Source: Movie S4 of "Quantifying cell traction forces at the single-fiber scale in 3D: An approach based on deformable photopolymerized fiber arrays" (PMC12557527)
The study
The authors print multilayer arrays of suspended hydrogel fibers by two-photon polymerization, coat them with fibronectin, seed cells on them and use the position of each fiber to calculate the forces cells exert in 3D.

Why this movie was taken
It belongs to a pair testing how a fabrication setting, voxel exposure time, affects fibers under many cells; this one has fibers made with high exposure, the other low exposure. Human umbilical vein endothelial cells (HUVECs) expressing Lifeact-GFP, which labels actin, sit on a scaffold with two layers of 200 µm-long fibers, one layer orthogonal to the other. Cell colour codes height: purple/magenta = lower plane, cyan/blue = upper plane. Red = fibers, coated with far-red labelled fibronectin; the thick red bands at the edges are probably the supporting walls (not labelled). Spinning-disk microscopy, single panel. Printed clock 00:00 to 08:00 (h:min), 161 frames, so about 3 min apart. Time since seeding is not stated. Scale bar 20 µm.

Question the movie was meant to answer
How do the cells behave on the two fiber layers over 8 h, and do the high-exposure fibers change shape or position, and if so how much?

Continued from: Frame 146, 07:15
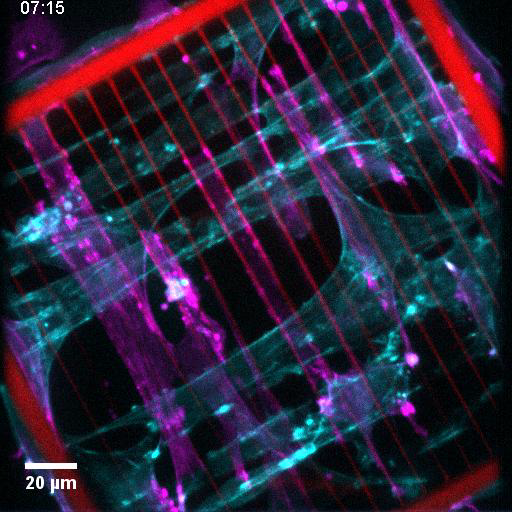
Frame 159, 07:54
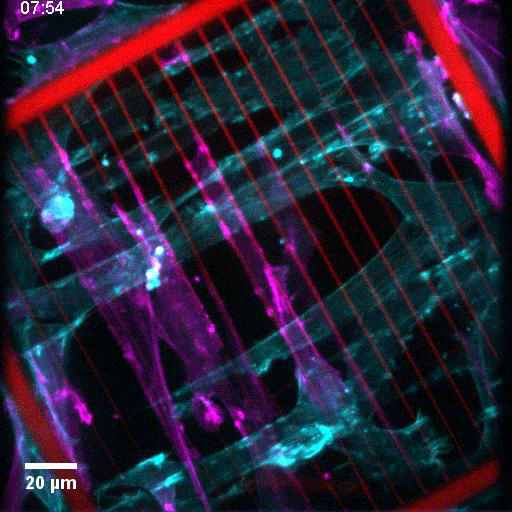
The HUVECs are dismantling one junction between layers, and a large upper-plane web recoils after it. The right-hand lower-layer cell loses its upper prongs first, while its leg holds a lower fiber about 3.5 µm out of line through 07:39. By 07:42 the fiber has sprung back to within 0.3 µm of its start, though a thin tether of the cell remains. Only then does the web's inward-curved edge, nearly stationary until 07:42, jump back, about 25 µm by 07:51, as the leg disappears. So the leg probably lost its hold on the fiber first, and the web, no longer braced against actomyosin tension, gave way next. Upper-plane material meanwhile spreads into the gap near the upper wall.

The lower-right cell repolarizes onto lower fibers. After contact its body draws into a concave-edged cone, with ruffled actin along two rails; its boundary with the central strip is unclear. At left, the recoiled upper-plane clump rounds into a blebbing ball, as expected after adhesion loss. The neighboring lower-layer front advances roughly 20 µm past the dead cell's fragments, which shift with it but persist. The fiber released at right stays on its starting line, so even 3.5 µm of bend was elastic.

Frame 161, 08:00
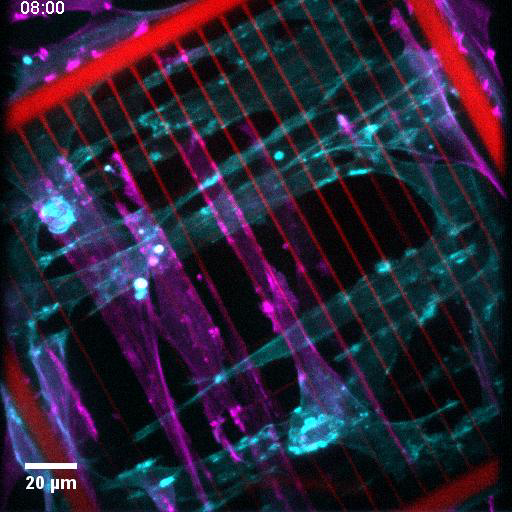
The HUVECs end the 8 h still remodeling. Near the left wall, the inward-curved upper-plane edge holds at 07:57 but its link to the wall-side cell is broken by 08:00, probably through failed adhesion or junction. At right, the web's recoil adds about 12 µm by 07:57, then stops, as if remaining anchors rebalance actomyosin tension. The central upper-plane sheet loses its ruffle and tapers to a taut spike. Beside it, dense F-actin gathers into a compact ring while the strip trailing it becomes patchy, suggesting cortical contraction or circular ruffling. A lower-layer front extends two prongs about 13 µm, and the dead cell's fragments separate without clear uptake.

Lower fibers that cells have left lie within about 0.3 µm of their 00:00 lines, including those bent by 2–4 µm earlier, so repeated pulls have left no permanent set. Fibers still gripped remain bent: the one beside the dead cell's fragments by 2.2 µm, its neighbor by about 1.3 µm, and the pair under the central ribbon by about 1.2 µm each, toward one another. The upper fibers, clear at the start, are now too faint or covered for a final reading.

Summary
HUVECs grip fibronectin fibers, assemble F-actin along them and pull, presumably through integrins and actomyosin, so each cell takes its direction from its layer. At 00:00 scattered cells include aligned two-edged spreaders and compact or blebbing ones. Most compact cells followed spread within about 45 min, and an apparent newcomer went from blebbing ball to roughly 90 µm span between 02:06 and 02:21. Spread cells draw the fibers they hold together; the upper pair under one long structure closes within 30 min. Cells then cycle through protrusion, anchorage, tension and release: fronts advance at about 1–2 µm/min, while failed ends recoil 20–40 µm within minutes (02:42, 05:51, 07:48) and released fibers spring back. Sites are often regripped, as by 03:03 and 06:51. From about 03:12, webs with smooth, inward-curved F-actin edges increasingly link the layers, and one migrant turns from lower to upper fibers (05:15–06:09). One knobbly cell never spreads and fragments after 05:24. By 08:00 cells cover much of the array without settling into a stable sheet.

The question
The movie answers this well for the lower layer. Cells align with each layer, bridge both and repeatedly exchange grips. After correcting a whole-scaffold drift of about 2.3 µm, untouched lower fibers stay within about 0.3 µm of their starting lines, but gripped ones bend 1–4 µm: the ribbon's pair by about 2 µm each at 00:54, one fiber by 3.7 µm at 02:03 and another by 3.6 µm at 07:39. On release they return within 0.1–0.3 µm (01:12, 03:03, 07:45), so bending is elastic, with no permanent set seen. Fibers still gripped at 08:00 remain 1–2 µm out of line. Two upper fibers yield more: their mid-span gap closes from 7.7 µm to one unresolved line by about 00:30, roughly 5 µm each if they began 10 µm apart; later the upper set is too faint to follow. In the low-exposure partner movie, neighboring fibers cross and merge into bundles, and at 08:00 the median tracked shift in the lower layer is about 1.8 µm, against 0.2 µm here. So high-exposure fibers deflect less and keep their order, but are not rigid. The cells differ between the two movies, so this comparison is between single scaffolds.

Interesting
1. Loss of one grip may release another through shared tension. A lower-layer leg and the upper bundle fail within the same 3 min (05:48–05:51). At right, a fiber springs back by 07:42, before the web it braced recoils (07:45–07:51). Confidence is moderate for coupling and for that order. Laser-cutting one leg, with faster imaging and an adhesion marker, would test causality.

2. Inward-curved webs may be multicellular, an early step toward endothelial networks. Several appear joined at 03:33 and 08:00, but one cell gripping both layers fits too. Confidence is low. VE-cadherin and membrane labels, mixed differently colored cells and junction blockade would distinguish these.

3. Upper-fiber signal falls to about half by 01:00 and a quarter by 04:00, while lower fibers keep about half. Cells may strip or remodel fibronectin, or pull fibers out of the imaged plane; covering, bleaching and focus drift, likely given the lateral drift, are equally possible. Confidence is low that this is biological. Cell-free controls, full z-stacks and a separate hydrogel dye alongside labelled fibronectin would separate coating loss from fiber movement.

